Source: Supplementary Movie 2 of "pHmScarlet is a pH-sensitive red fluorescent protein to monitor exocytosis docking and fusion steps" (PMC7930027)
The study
The authors engineer pHmScarlet, a red fluorescent protein derived from mScarlet-I whose brightness depends on pH (dimmer in acid, brighter near neutral), and test it as a label for secretory vesicles in living cultured cells.

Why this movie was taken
It tests the probe in a neuronal cell line. An HT-22 mouse hippocampal neuronal cell transiently expresses the vesicle membrane protein VAMP2 fused to pHmScarlet. Vesicle interiors are acidic (about pH 5.5); the medium is about pH 7.4. Exocytosis is evoked with a high-potassium buffer (70 mM KCl) at 37 °C. Imaging is TIRF, so only a thin layer (about 100 nm) next to the coverslip-facing membrane is seen. Single panel, one channel (561 nm excitation) shown in grey; brighter means more pHmScarlet signal. The methods give 50 ms exposure, but the movie's frame interval is not stated; no clock or scale bar is visible in the supplied first and last frames. Many file frames are repeats (about 400 distinct of 1200).

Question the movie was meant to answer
How does the VAMP2-pHmScarlet signal behave over time, at individual spots and across the cell footprint, in a stimulated cell?

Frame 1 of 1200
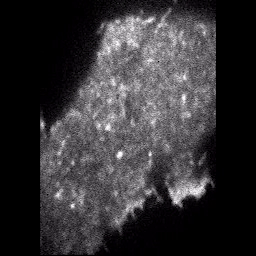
The HT-22 cell carries VAMP2, the vesicle SNARE that pairs with plasma-membrane SNAREs to drive fusion, with pHmScarlet presumably on its luminal end. Inside a vesicle at about pH 5.5 the probe is protonated and dim. When a fusion pore opens, protons escape, the probe meets medium at about pH 7.4 and brightens, and VAMP2 can then spread into the plasma membrane or be retrieved by endocytosis and re-acidified. High potassium should depolarise the cell and, in excitable cells, let in the calcium that triggers fusion. The movie asks whether single fusions stand out as sudden flashes and how the whole surface pool changes.

At this moment the adherent membrane already holds much VAMP2-pHmScarlet: signal fills the footprint out to thin, filopodium-like protrusions, as expected for probe exposed to neutral medium, probably from earlier constitutive fusion and overexpression. The ragged margin and one end of the cell are brighter, perhaps because membrane there is folded or closer to the coverslip. A few compact spots exceed this background; they could be recent fusions, surface clusters or endosomes not yet acidified, and one frame cannot separate these. Resting acidic vesicles should be mostly hidden. Nor does the frame show whether potassium has arrived.

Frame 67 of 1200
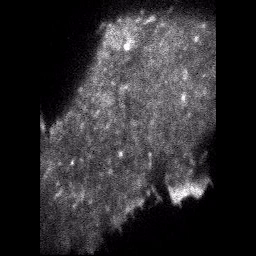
Individual vesicles are probably fusing with the adherent membrane, one here and one there, rather than in a synchronised burst. The best case lies on the far side: a weak VAMP2-pHmScarlet spot brightens, erupts near frame 39 into a flash that widens at once, and its haze thins into the membrane by about frame 50. A fainter patch swells and fades toward the opposite end of the cell at almost the same time. A pore opening that neutralises the lumen, followed by VAMP2 spreading away, explains both.

Other spots leave no patch. One switches on in mid-cell, stays for a while and is gone by the middle of the interval. Another near the far edge shifts slightly, elongates and dims, as a neutral endosome entering the evanescent field might. A third has just flared inside the brighter end of the cell, where a weaker spot had come and gone.

Spots present from the start persist, so they are more likely surface clusters or endosomes than fresh fusions. The footprint dims by about a tenth, so these events do not outweigh bleaching or retrieval, and a potassium response is not evident.

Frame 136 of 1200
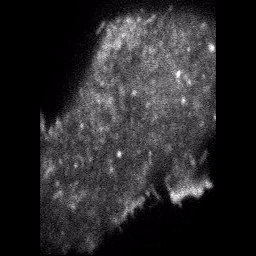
Vesicle fusion keeps spilling VAMP2-pHmScarlet into the surrounding membrane, now at several sites. The flare in the brighter end of the cell enlarges and elongates, then loses its core. A second spot switches on by the nearby side margin and is soon replaced by a diffuse patch there. A third appears on the far side of the cell, stays compact for a while, broadens into an irregular patch and shrinks to a compact remnant that is still present. Smaller flashes in the opposite half and in mid upper cell also end as faint patches.

Flash, then spread, then dilution is what full fusion predicts: the lumen neutralises and VAMP2 diffuses away. An endosome drifting into the evanescent field should not leave such a patch. The remnant could be VAMP2 held in a cluster, perhaps awaiting endocytosis, or a neighbouring carrier that has not yet released.

After its flare the bright end stays about 1.8 times as bright as the footprint average, much as before, so membrane geometry still explains most of its glow. The persistent mid-cell spot still behaves like a stable cluster or endosome. Events remain staggered, while the footprint dims by about another tenth.

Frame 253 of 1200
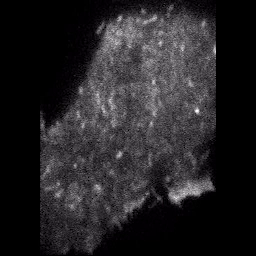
Vesicle fusion continues as scattered single events, and one in the middle of the upper half shows VAMP2 dispersing clearly. A weak spot there holds for about 15 frames, flares, and is replaced by a broad patch of VAMP2-pHmScarlet that is thinning now. De-acidification followed by escape into the plasma membrane explains this best. Nearer the side margin a second flare is less clear: it brightens along a short streak that was already present, then fades, leaving an irregular mesh. Because the streak came first, it probably marks a membrane fold, cortical barrier or tubular carrier rather than a track drawn by VAMP2 released in this event.

The compact remnant on the far side brightens once more and is quickly lost into a diffuse patch, so it had kept VAMP2 it could still release. Another old spot there broadens and lingers dimly, as if some VAMP2 stays clustered. A newer one stays compact and bright, so release or retention differs between sites.

The long-lived mid-cell spot has now dimmed and elongated, so it is less fixed than it seemed. The footprint keeps dimming, so any delivery is small or offset by retrieval or bleaching.

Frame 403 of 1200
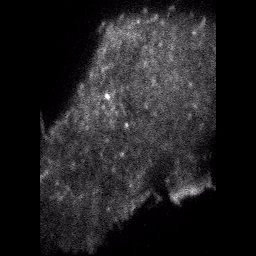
Vesicle fusion continues one site at a time, and the meshed region near the side margin receives VAMP2 repeatedly. First one arm of its mesh lights up, then a bright core erupts in its middle about ten frames later, and both pour into a broad, curved mesh of VAMP2-pHmScarlet whose outline was already faintly present. Another flash soon ignites at the edge of this region toward the margin and spreads out. A compact spot then lights up between that site and the mesh and is brightest now; it may be a further carrier. Several deliveries so close together suggest a local release hot spot, and the reused outline suggests that fixed membrane structure or cortical barriers guide the spread.

In mid upper cell, a spot switches on beside a weaker spot and stays compact for about 40 frames before giving way to a broad patch, as if a narrow pore neutralised the lumen before VAMP2 escaped. The largest flash, toward the far side, disperses within a few frames into a weak, broad haze.

The far-side spot that earlier looked retained widened into a haze and vanished early, so its retention was only transient. The long-lived mid-cell spot has weakened further, and the footprint still shows no sustained rise.

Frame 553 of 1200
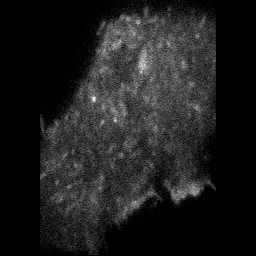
Two behaviours now separate: VAMP2-pHmScarlet that disperses after fusion, and VAMP2 that stays packaged and moves. The spot that lit up near the side margin stays compact and bright while moving toward that margin, quickly at first and then almost stopping, and it leaves no patch. This suggests a neutral endosome or a mobile surface cluster; a vesicle that fused but kept its VAMP2 together is also possible.

The mesh beside its path brightens twice more as broad glows, so that region does keep receiving VAMP2 even though the moving spot need not have fused there. In the opposite half of the cell two compact spots flash one after the other, and each becomes a diffuse patch that fades into the background.

In the upper middle, a spot holds its position and brightness for a while, then quickly shrinks to a weak remnant. Just beside it, a weaker spot present for some 40 frames suddenly erupts and is now an elongated patch. This is a second carrier fusing, and its compact stage fits either docking or a narrow pore before full opening.

The footprint still does not rise.

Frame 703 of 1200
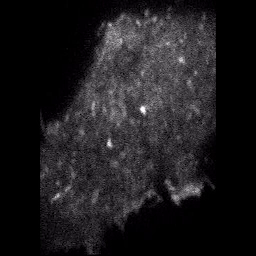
Vesicle fusion delivers VAMP2-pHmScarlet to the upper middle of the cell at least twice more, and one delivery is the largest so far. The earlier elongated patch fades; a weaker compact spot appears just beyond it, holds for about 15 frames, then erupts into a very large flash with a straight side and becomes a broad haze that takes about 40 frames to thin away. De-acidification followed by lateral VAMP2 spread explains this, and the straight edge hints at a barrier or close-contact boundary in the membrane. Nearer the side margin, another large flash spreads along membrane that was already mesh-like and leaves a mesh. A third, brief flash near the far edge also ends as a patch.

A neighbouring spot lights up soon after the side flash but behaves differently: it elongates, shifts only slightly, then becomes compact and very bright, so its VAMP2 stays together. It could be a fused vesicle retaining its cargo or a neutral endosome. Lower in mid-cell, one site brightens, weakens and brightens again, either through repeated fusion or axial movement of a single carrier.

The spot near the side margin fades almost in place. A thin streak toward the opposite end could be a tubular endosome. The large fusion lifts the signal around it for a while, but the surface pool gains nothing lasting.

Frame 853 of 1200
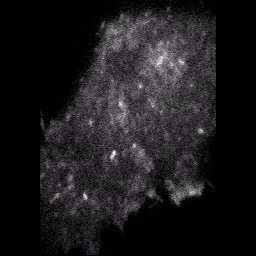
Several carriers spill their VAMP2 after staying bright and compact, so lumen neutralisation and dispersal can be separate steps. The very bright upper-middle spot first sheds a halo, regains a compact core, then erupts again and vanishes into the mottled membrane. My suggestion that its VAMP2 stayed together therefore holds only for a time, and it may have released in two steps. Nearer the upper end, a new compact spot lights up, elongates, holds for about 40 frames, then erupts near frame 844 into the largest flash of the interval and is now a broad, streaked haze. Either a narrow pore neutralised these lumens before VAMP2 escaped, or already neutral, perhaps tubular endosomes docked and then fused. The haze's size suggests a large carrier or neighbouring fusions.

The recurrent lower mid-cell spot also swells and dissolves into a patch, favouring fusion over simple axial movement, and a brief flash on its far side does the same.

After a mid-interval lull, which coincides with a brief dimming of the whole image, activity climbs: six sites light up within about 20 frames late on, and flashes in the upper middle and near the concave margin have just spread into patches. This is the densest clustering so far, though no stimulus marks it. The streak at the opposite end persists.

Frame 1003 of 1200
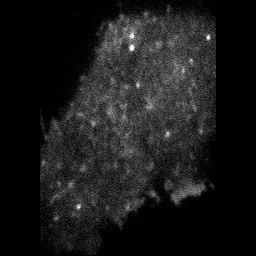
Vesicle fusion opens this interval at the high rate just reached: six more sites light up within about 15 frames, and several in the upper and middle cell spread quickly into hazes. The strongest VAMP2-pHmScarlet flash comes later and has a visible prelude. Near the far side, a spot stays put and compact for about 40 frames, then becomes an intense, enlarged flash with a halo that thins quickly around a weak core. A docked carrier probably opened a narrow pore, or moved closer to the membrane, before it opened fully and its VAMP2 spread away.

Mid-cell carriers follow two courses. One compact spot gains a close partner and then fades without a patch. The partner stays bright, then swells and breaks up into a broad, streaked haze, so it fused after a long compact phase. Near the concave margin a brief flash leaves a patch that merges with this haze. Another mid-cell spot dims and rebrightens almost in place, suggesting reuse or axial movement.

Toward the opposite end a very bright spot shrinks slowly without dispersing. Late on, two bright spots light up side by side near the upper end, one where a weaker spot already lay. The footprint dims slightly overall, so there is no net surface gain.

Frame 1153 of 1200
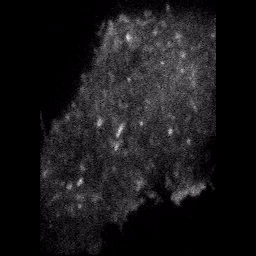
Vesicle fusion runs through full sequences at several sites, the largest on the far side of the upper cell. A compact spot there brightens, erupts into a large VAMP2-pHmScarlet flash with a halo, then becomes a wide, faint haze that thins away. Near the concave margin, a small spot holds for a few frames, flashes and fades as a patch, and late on another far-side spot does the same. The repeated compact prelude makes docking or a narrow pore, followed by full opening and lateral escape of VAMP2, likely. Two small spots left at the largest site could be unreleased clusters or other carriers.

VAMP2 in mid-cell instead ends up in an elongated structure. A flash there becomes a patch, then a streak, and weakens; a bright rod then appears with a second, weaker arm at its tip, shifts slightly and persists. Its shape suggests a tubular endosome or recycling carrier at near-neutral pH, though whether it formed from the earlier patch is unclear.

Of the paired upper-end spots, one spreads briefly into an elongated glow and is gone, while the other lingers. The footprint shows no net rise, although the largest fusion brightens the membrane around it for a time.

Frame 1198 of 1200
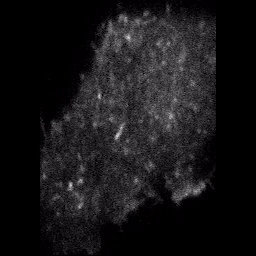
Vesicle fusion continues to the end, with a bright flash in mid-cell toward the far side. VAMP2-pHmScarlet there goes from at most a faint spot to an intense one within a few frames, then shrinks to a weaker core within a haze, and that core, at about two fifths of its peak, is still present at the end. Rapid lumen neutralisation followed by partial lateral VAMP2 escape explains this best, with some VAMP2 still held at the site. A steady spot beside it disappears as the haze spreads, perhaps through its own fusion, re-acidification or departure. Near the concave margin, another brief flash smears into a short patch and is gone.

The mid-cell rod keeps its shape and position, so its VAMP2 stays confined, supporting a tubular endosome. The patch at its tip instead opens into an arc and fades, probably dispersing into the membrane. Most new compact spots elsewhere persist, so their nature stays open.

Across the movie the footprint loses a little over half its brightness, and single deliveries never raise the surface pool for long; bleaching, retrieval or dilution could offset them. Abrupt brightenings become about two and a half times as frequent in the last third, starting with a cluster near frames 830-870. With no visible onset of potassium stimulation, evoked and constitutive fusion still cannot be separated here.

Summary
VAMP2-pHmScarlet is dim in acidic vesicles and brightens when a fusion pore neutralises the lumen; VAMP2 can then spread through the plasma membrane or be retrieved and re-acidified. No frame interval is given, so times here are frame numbers. At frame 1 the adherent membrane of the HT-22 cell already holds a large surface pool. From then to frame 1198, probable fusions appear singly across the footprint. Many flash and become a haze or mesh that thins away (near frames 39, 336, 551, 585, 844, 955 and 1050), as expected for full fusion and lateral dilution. Several of these begin as a compact spot that holds for tens of frames before it erupts. Others move, persist or vanish without a patch, and may be neutral endosomes, surface clusters or fused vesicles that keep their VAMP2. Abrupt brightenings are more frequent late, with a cluster near frames 830-870. Meanwhile the footprint loses a little over half its brightness, so deliveries do not outweigh bleaching, retrieval or dilution.

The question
The movie answers this partly. At individual spots, VAMP2-pHmScarlet brightens abruptly and then follows different courses: dispersal, prolonged compact signal followed by dispersal, or disappearance without a visible patch. Across the footprint, the signal falls fastest in the first 250 frames and slowly afterwards; the largest fusions lift the signal around them only briefly. The paper's INS-1 movie dims similarly, by a little under half, so bleaching is a likely contributor, but endocytosis cannot be separated from it. Abrupt brightenings number about 6 per 100 frames before frame 800 and about 14 after. That could be a delayed response to potassium, but no stimulus onset or unstimulated baseline is shown, events also become more detectable or frequent over time in the INS-1 movie, and not every brightening is a fusion. So the movie cannot show that potassium evoked these events. Nor does it measure pH, so fading by spread and by re-acidification is separable only where a haze appears.

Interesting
1. Many carriers stay compact for tens of frames and then erupt and disperse (near frames 335, 551, 585, 844, 955, 990 and 1050). A narrow pore may neutralise the lumen before VAMP2 escapes. In cultured neurons, some receptor cargo likewise stays clustered at its insertion site before delivery, through pores that close and reopen [PMC4217495]. Confidence is moderate, because approach to the membrane or an already neutral carrier could look similar. Test by adding a lumenal cargo, briefly acidifying the medium, and using polarised TIRF.

2. Released VAMP2 near the side margin repeatedly fills a mesh whose outline is already faintly there (near frames 299-340, 517 and 650). Fixed structure, such as cortical actin or membrane folds, may channel its spread; in other cells cortical actin transiently confines membrane proteins [PMC5500227]. Confidence is moderate for a fixed structure and low for actin. Test by imaging actin and a membrane dye alongside, then perturbing actin and tracking single VAMP2 molecules.

3. A mid-cell rod appears near frame 1120 and keeps its shape to the end (frame 1198). VAMP2 may be confined in a near-neutral tubular endosome, although a membrane fold or surface-connected tubule is possible. Confidence is low to moderate. Test with recycling-endosome markers: brief external acid should quench surface-connected probe quickly while sparing a sealed tubule.

